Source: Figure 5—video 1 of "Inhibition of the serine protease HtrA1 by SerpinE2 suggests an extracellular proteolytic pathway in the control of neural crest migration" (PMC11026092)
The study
The authors work with Xenopus laevis embryos and ask whether a secreted protease, HtrA1, and a protease inhibitor, SerpinE2, have a role in the development of the neural crest, an embryonic cell population that arises at the border of the neural plate. They change the levels of these proteins by injecting mRNA or antisense morpholinos, and examine whole embryos and cultured tissue.

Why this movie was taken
It is the control for a companion movie of SerpinE2 morpholino-injected cells. Embryos received 40 ng standard control morpholino in the animal pole at the four-cell stage. Cranial neural crest was explanted at stage 16/17, plated on a fibronectin-coated glass-bottom dish and filmed on a Zeiss inverted microscope 7 h after culture, for 20 min. It is a single greyscale panel; no fluorescent marker is mentioned for this movie. The frame interval is not stated and no clock is printed. Scale bar 10 µm.

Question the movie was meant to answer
How do control neural crest cells look and behave on fibronectin, in their shape, edges, contacts with one another and position, over the filming period?

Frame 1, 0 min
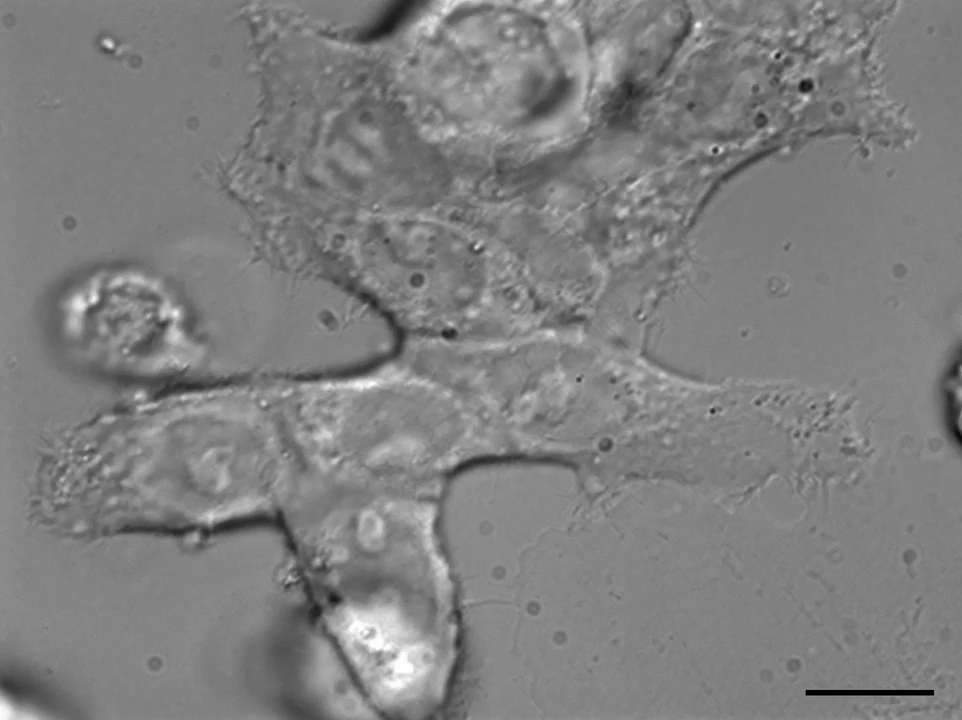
These are cranial neural crest cells, a population induced at the neural plate border that loosens its epithelial ties and migrates into the head. On fibronectin, integrins couple the matrix to actin: polymerisation pushes out lamellipodia and filopodia, while myosin contracts the cell body. In other work on Xenopus crest, N-cadherin contacts inhibit protrusion and Rac1 where cells touch and promote both at the free edge (PMC2913244), so outer cells are biased toward open space. HtrA1 and SerpinE2 could alter this balance by changing the matrix or the signals around the cells. This control shows the baseline for the SerpinE2-depleted companion.

Seven hours after plating, most of these cells have attached, spread and polarised. They form a branched, connected group, and their outer ends flatten into thin, ruffled lamellae fringed with fine spikes, either filopodia or retraction fibres; one still frame cannot say which. Between these ends several free edges are smooth and concave, as expected of contractile cortex strung between adhesions. Neighbours meet along narrow seams. Nuclei are visible in the flattened bodies, and small granules in the right-pointing cell are probably yolk or lipid. Fine branching threads lie on the bare dish beyond it, possibly membrane left by cells that have withdrawn, or matrix fibrils. A few cells remain rounded and thick, so they are poorly spread. Direction of movement cannot yet be judged.

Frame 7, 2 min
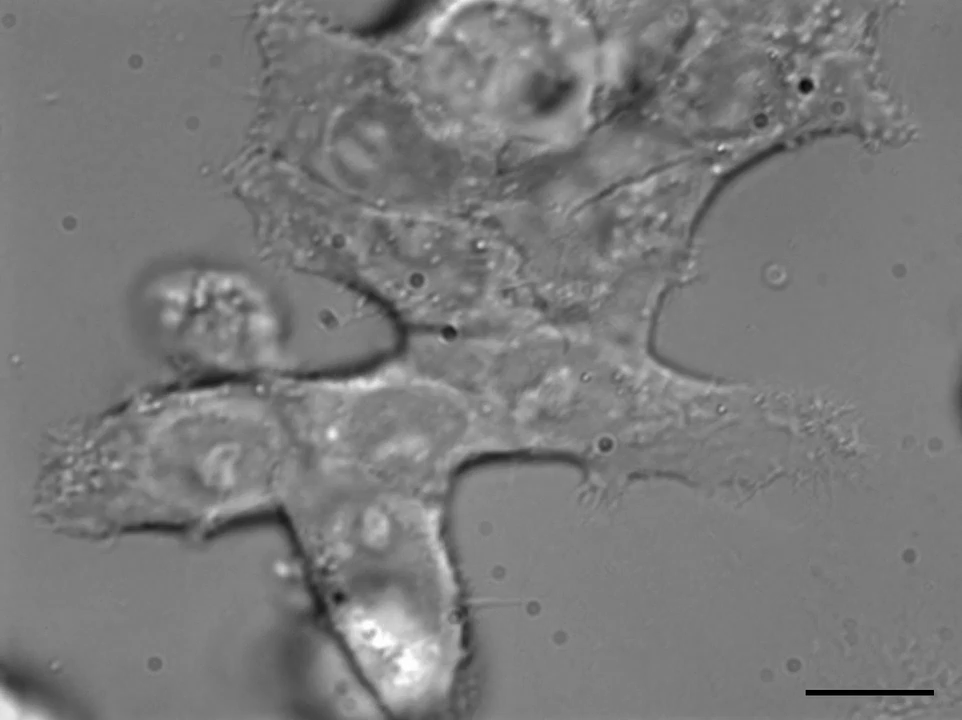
The spread cells hold their positions and contacts over these two minutes: nuclei and bodies shift together by about 0.4 µm, too little and too uniform to be crawling. The fine fringe has become indistinct on nearly every free edge at once, and so have the thin threads on the bare dish, which no cell controls. The focal plane has therefore moved, and most of the apparent loss of spikes cannot be read as withdrawal of lamella. The smooth, concave margins and clearer seams that stand out now may also have been there before, set by actomyosin tension between adhesions. The right-pointing cell keeps a ruffled tip with short spikes.

The rounded cell beside the group behaves differently: it travels about 6–7 µm along its neighbour's edge, far more than any spread cell. Being thick and without a visible lamella, it is probably weakly held by fibronectin. It may be crawling by blebs, rolling passively, drifting in the medium or being tugged by its neighbour; this pair of frames cannot distinguish these.

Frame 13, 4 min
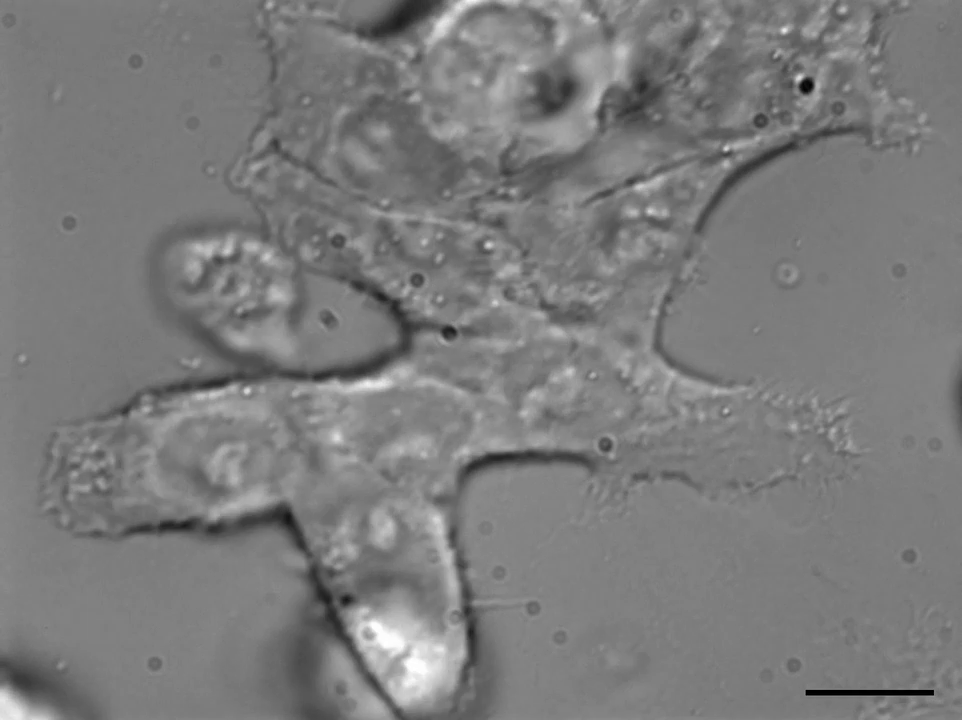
The spread cells still hold their places and contacts, and most of the change is at their edges. The upper-left cell has lost much of the spiky fringe on its free side, leaving a smoother, slightly concave margin between pointed corners; focus is unchanged over this interval, so this is probably real withdrawal of lamella under actomyosin tension while adhesions hold the corners. The left-pointing cell's tip has also become blunter without moving back. The right-pointing cell's ruffled edge has drawn in slightly, by roughly half a micrometre.

The rounded cell has slowed to about 2 µm of movement and stretched into an oblique oval, its tapered end against the lower neighbour and its flank close to the upper cells. That deformation argues against simple rolling; it may be pulling on a new contact or being squeezed, though blur hides any attachment.

Nuclei and specks stuck to the bare dish shift together by about 0.4 µm, so this is stage drift and the group is not migrating.

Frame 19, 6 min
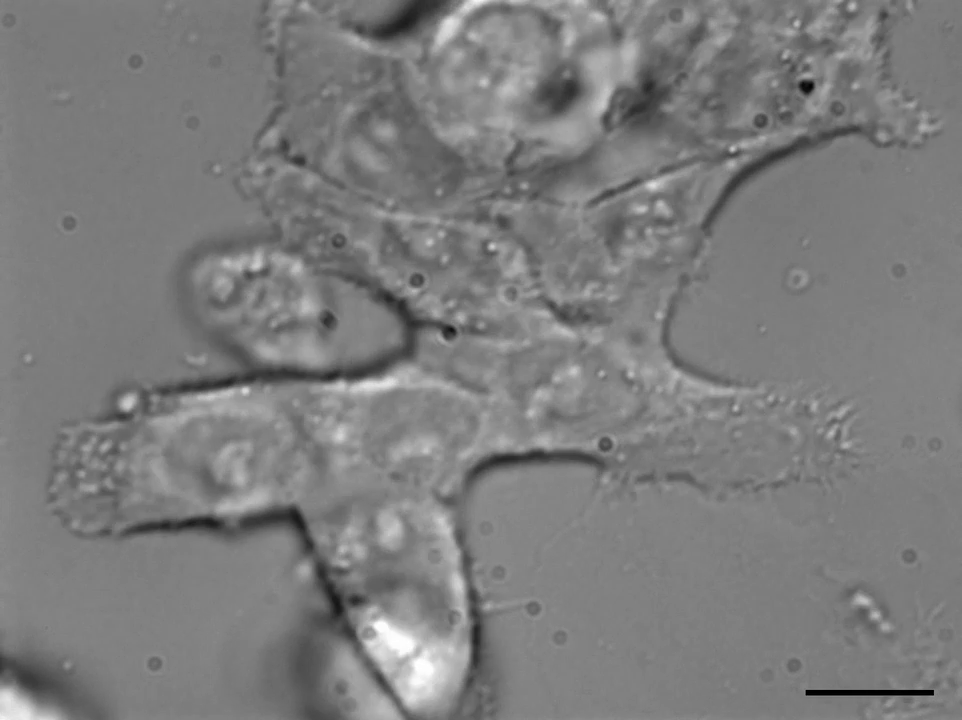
The spread cells remain an anchored, connected sheet: their nuclei and seams move together by about 0.4–0.5 µm along with specks stuck to the dish, so this is drift rather than migration. Allowing for it, the right-pointing cell's ruffled tip has pulled back by roughly a micrometre, while the outer ends of its spikes have scarcely moved. That pattern suggests retraction fibres, membrane still stuck to fibronectin as the lamella behind it withdraws. A faint thread at the lower corner fits the same reading.

The left-pointing cell keeps its ruffled front without advancing. A small, round, refractile bump has appeared at its upper shoulder, possibly a bleb pushed out by cortical pressure, although a folded ruffle or stuck debris would look similar.

The rounded cell moves another 1–2 µm beyond the drift, deeper into the cleft between its neighbours, and narrows the open space there. Continued movement in one direction makes random jostling less likely, but crawling, pulling through contacts and a gentle flow would all fit, and its lower surface is out of focus.

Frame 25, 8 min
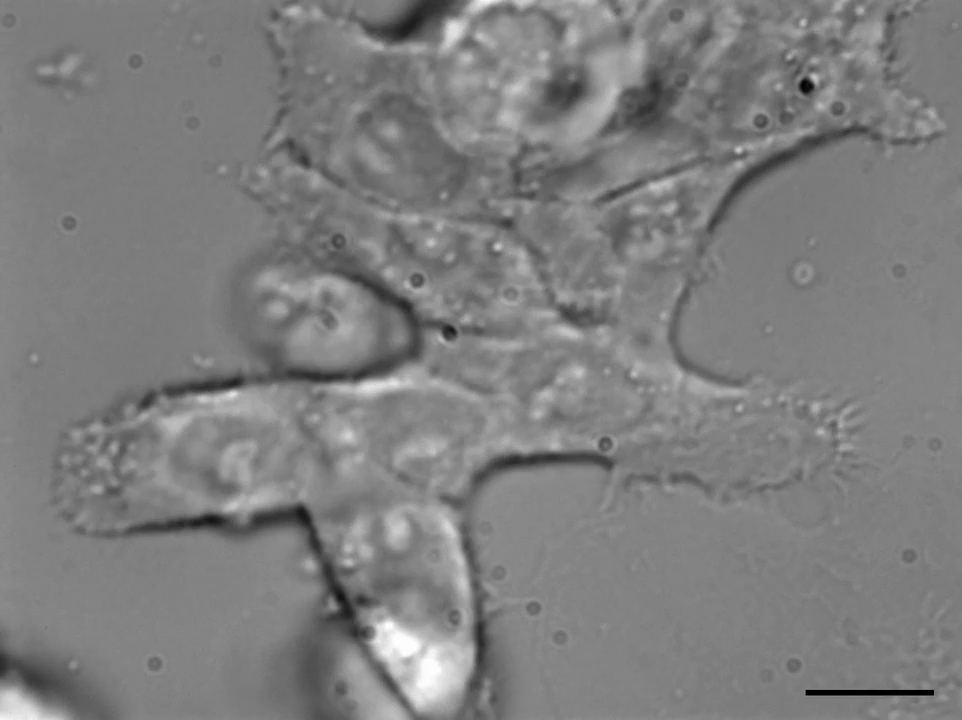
The rounded cell speeds up again and all but fills the cleft between its neighbours. Its rear moves inward by about 4 µm beyond a drift of roughly 0.4 µm, and its front crosses most of the space that was open at 6 min. Its granular contents travel along with it, so the body is translocating rather than just extending a protrusion. A small clear zone at its front could be an organelle-free bleb or the last of the gap. The bordering spread cells do not visibly give way, so the cell follows their edges, whether by crawling, pulling on contacts or being nudged by fluid.

The spread cells keep their seams and adhesive corners. The right-pointing cell's lamella withdraws by another half micrometre or so, and its fringe now reads clearly as straight spikes whose outer ends stay fixed on the dish, as retraction fibres would. Short fibres at its lower corner fit the same local retraction. The left-pointing cell's front has rounded off at its upper corner, and its refractile bump is gone. Bleb retraction would explain that, but loose debris has also moved elsewhere, so detachment is equally plausible.

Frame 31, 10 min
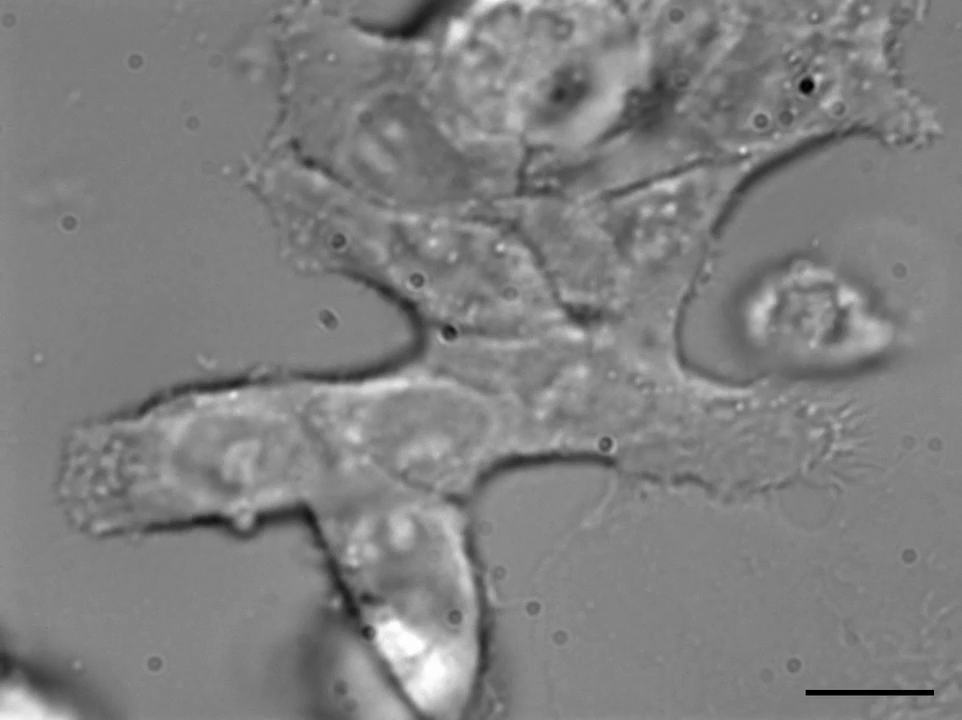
The rounded cell has abruptly left the cleft, and a rounded, ragged, out-of-focus body now sits in the open bay on the far side of the group. If this is the same cell, it crossed nearly 40 µm in two minutes, much too fast for crest crawling, so fluid probably carried it over the sheet. Its ragged ring of contents and pointed tail resemble the rounded cell as it looked at 0 min, which favours the same cell, but a second floating cell arriving remains possible. Loose debris has also been displaced or lost, consistent with medium flow. The cell was therefore at most loosely held, which weakens the case for active crawling.

The vacated cleft keeps its smooth, concave margin, with no visible recoil or tear, so the spread cells were probably not under strong pull from the departed cell. They keep their corners, apart from about 0.25 µm of drift. The right-pointing cell's tip spikes look longer because the lamella behind them has drawn back again by about half a micrometre while their ends stay put, and a longer thread trails from its lower corner; both are probably retraction fibres. In the upper sheet, the thick round body's upper outline, a single arc until 6 min, has become two lobes, perhaps from surface blebbing or the start of division, which an unlabelled view cannot separate.

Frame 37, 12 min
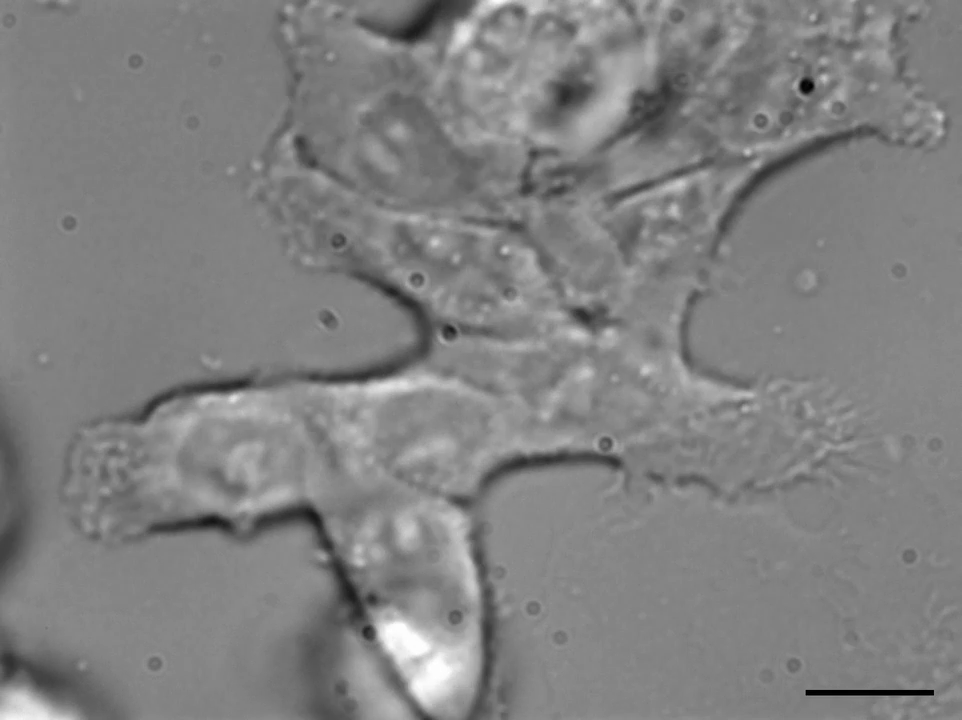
The spread cells stay anchored while their free ends are reshaped. In the left-pointing cell, the thin ruffled front now meets the thicker, nucleus-bearing body at a sharp upper shoulder, and the compact rim along its lower flank has become scalloped over its front 3–4 µm. The tip itself does not move beyond roughly 0.3 µm of drift, so the lamella has probably flattened at that corner without a forward step. The bump on its lower flank is also less refractile.

Elsewhere, the upper-left cell's outer margin draws in by somewhat under a micrometre, and the upper-right cell's spiky corner becomes a rounded lobe. The right-pointing cell's lamella withdraws a little further, leaving longer spikes anchored in front of it. Its lower margin is more scalloped and the trailing thread has shortened, as expected if a retraction fibre recoiled or detached.

The floating body has left the bay, leaving no visible mark on the bordering margin, which strengthens the case for passive transport. A rounded body at the opposite border cannot be identified as the same one.

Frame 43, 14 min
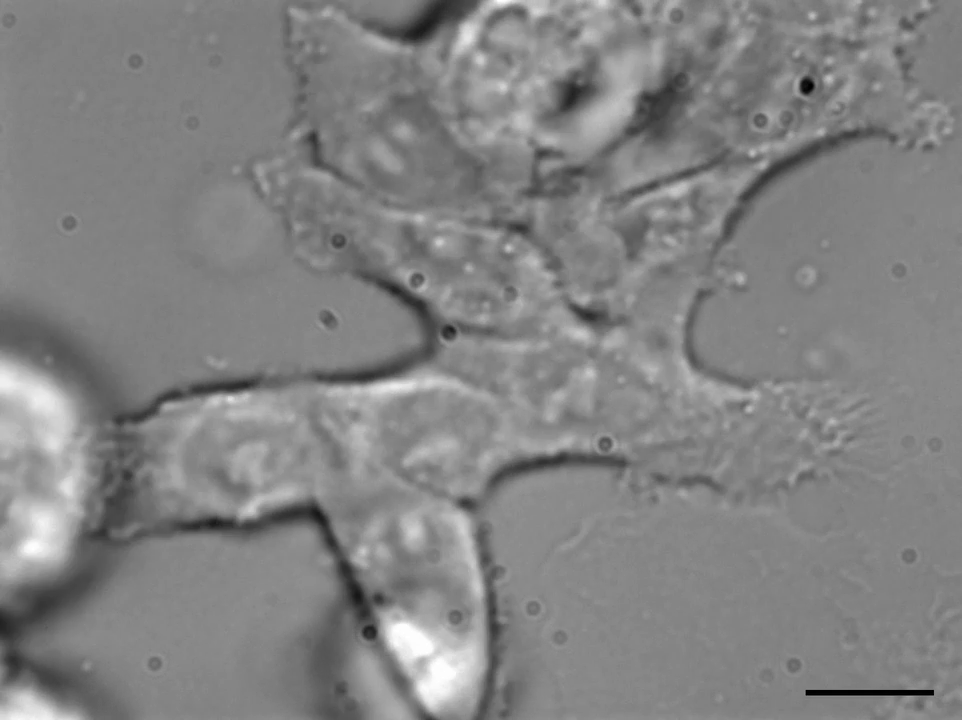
A rounded cell about 20 µm across has moved in by roughly 5–8 µm and now lies against, or just above, the left-pointing cell's ruffled front. It has no visible lamella, so it is probably loosely attached and may be carried by fluid rather than crawling. The left-pointing cell's ruffled texture remains visible beside it. In other Xenopus crest work, contact between two cells dismantles matrix adhesions near the contact within about 30 s (PMC5988567), but the rounded cell's optical shadow covers this tip, so neither collapse nor adhesion can be established. The bump on the cell's lower flank has disappeared, as expected if a bleb retracted or debris detached.

The upper-left cells show clearer retraction without any visible contact there: the upper cell's free edge is pulled in by about 1–2 µm near its lower corner, so its neighbour's blunt, ruffled corner now stands out beyond it above a slightly concave margin. Actomyosin is probably pulling in membrane between persistent adhesions. On the right-hand bay, a small ruffled lamella now projects from the margin, new protrusion while other edges withdraw. The right-pointing cell keeps its anchored spikes, and its front does not advance.

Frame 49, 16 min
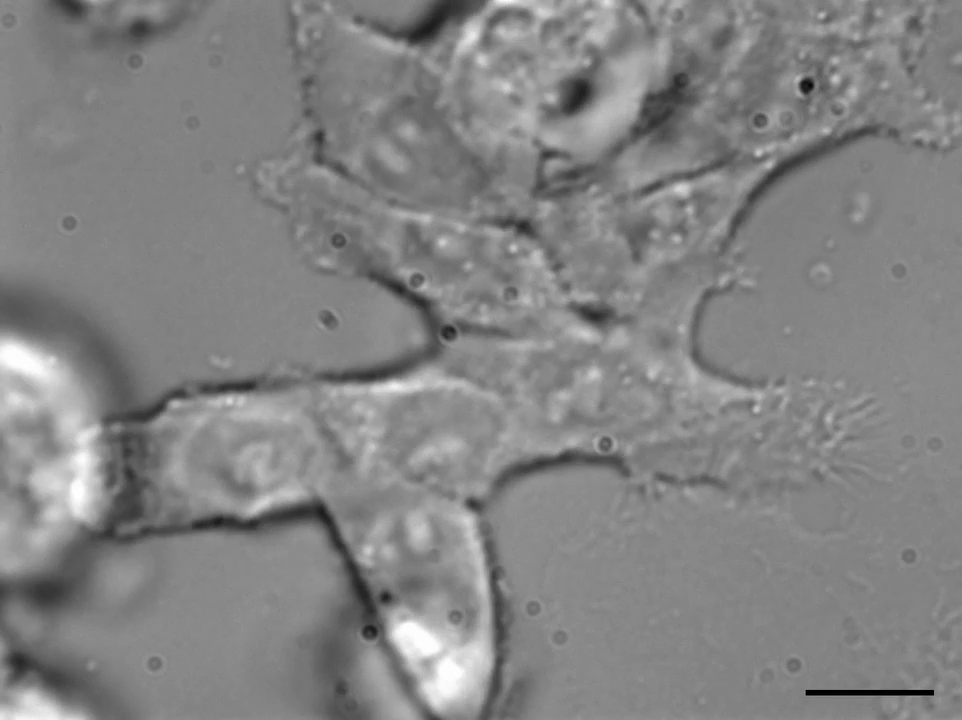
The rounded cell now meets, or slightly overlaps, the left-pointing cell's front. It advances about 1 µm more than the roughly 0.4 µm drift, and its facing edge becomes a bright rim matching the width of that tip. The fine fringe is no longer distinguishable there, and a darker band lies just behind. The fringe may have folded or retracted on contact, or it may simply be hidden by refraction from the thick rounded cell. The left-pointing cell's body and nucleus do not back away beyond drift, so two minutes of proximity has caused no clear repulsion. Because the rounded cell stays here instead of sweeping past, weak adhesion is now somewhat more likely.

Elsewhere, the small lamella on the right-hand bay keeps projecting and spreads further into the open space. The upper-right cell's rounded lobe has flattened into a thinner, granular corner, with no advance beyond drift. The right-pointing cell's lamella has drawn back again by up to a micrometre, leaving splayed spikes whose ends are fixed on the dish. Concave margins between anchored corners persist, so the group is still remodelling its edges without net migration.

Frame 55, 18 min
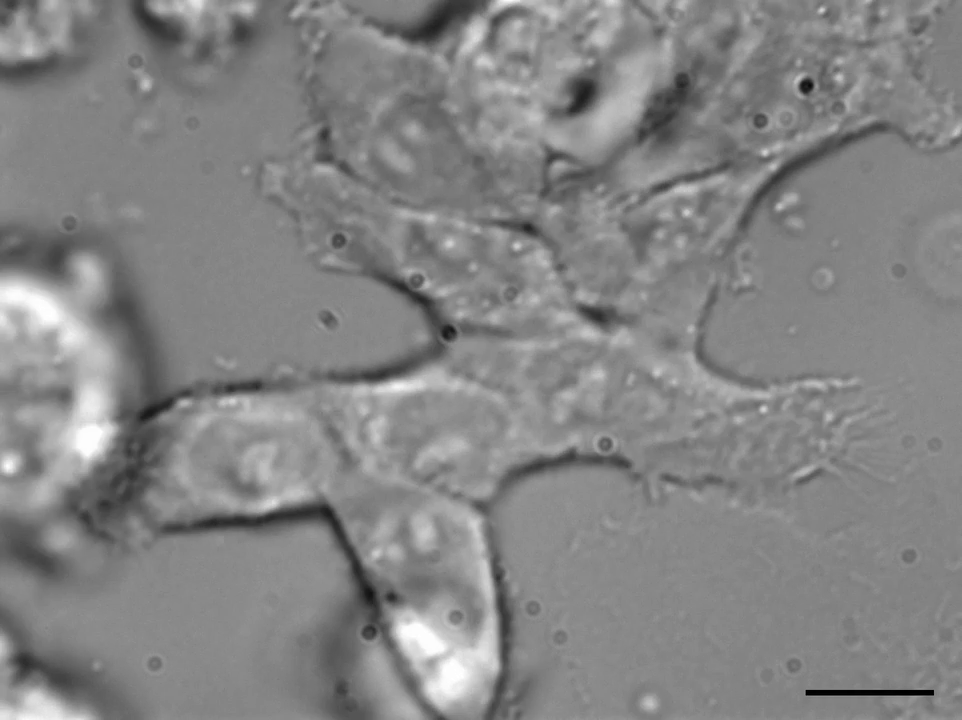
The left-pointing cell's lower front corner becomes visible again as the rounded cell shifts about 5 µm sideways, and it still carries a thin, ruffled lamella. Allowing for drift, this corner lies within about a micrometre of where the front stood before the rounded cell arrived, and the lower rim stops at about the same place as then. The lamella therefore seems to have persisted rather than collapsed, with at most a slight bulge at its lower edge. The upper front corner looks drawn back, but the rounded cell's rim and shadow lie across it, so a redirected protrusion or contact inhibition cannot be inferred. The nucleus and body do not back away beyond roughly 0.4 µm of drift.

The rounded cell shows a small side bump, possibly a bleb. Any adhesion is loose, since other rounded cells and debris have also moved, consistent with flow.

The right-pointing cell's spikes stay anchored and do not extend, so their length still reflects the earlier withdrawal of the lamella. Bright folds, probably ruffles, appear on its lower edge and along its upper flank. The lamella on the right-hand bay remains, and the upper-left margin draws in slightly.

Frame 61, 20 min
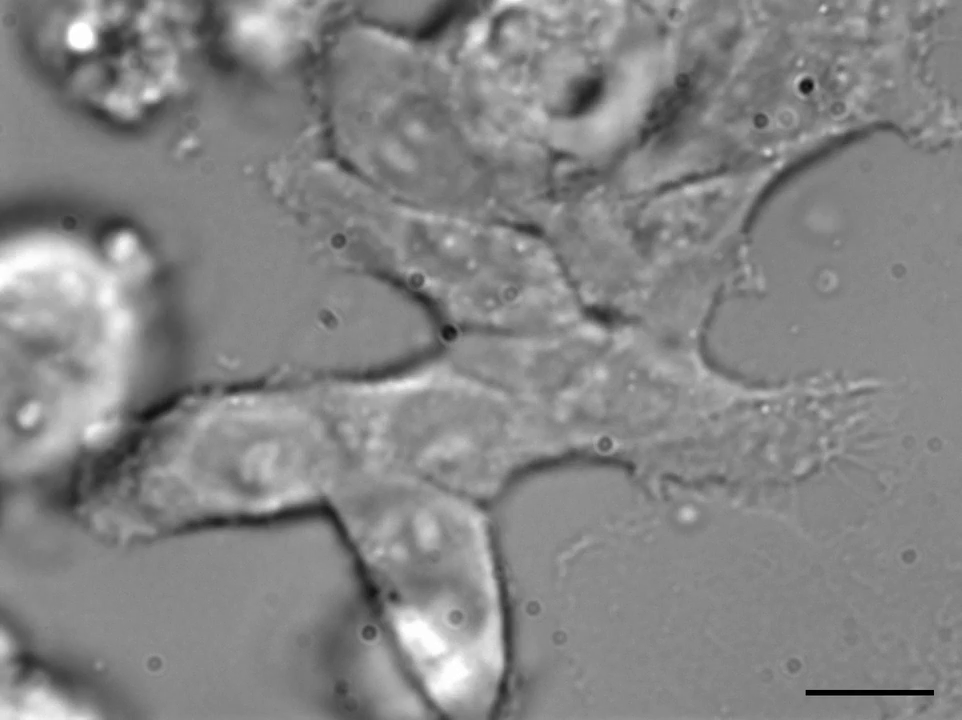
The left-pointing cell's ruffled lower corner is now a clear lobe, seen better because the rounded cell has shifted about another 3 µm toward the upper shoulder. After drift its front still lies within about a micrometre of its position before the rounded cell came, so this cell has neither advanced nor been driven off. The upper front corner remains under the rounded cell's rim and shadow, which leaves any local contact response unresolved. The rounded cell carries its side bump with it, and loose attachment remains likely.

Elsewhere, the upper-left cell's free edge has a smoother, thicker rim, set back slightly from its neighbour's corner. The lamella on the margin of the right-hand bay persists as a scalloped lobe. The right-pointing cell's lower fold has shrunk, as expected of a transient ruffle, and its spikes look more bunched; their ends have not moved outward, so they are most likely retraction fibres left as the lamella withdrew about 4 µm over the recording.

Over 20 min, these control cells stayed spread and connected, remodelling their edges without net migration: after drift, their nuclei ended within roughly half a micrometre of where they began. This short record cannot exclude slower movement.

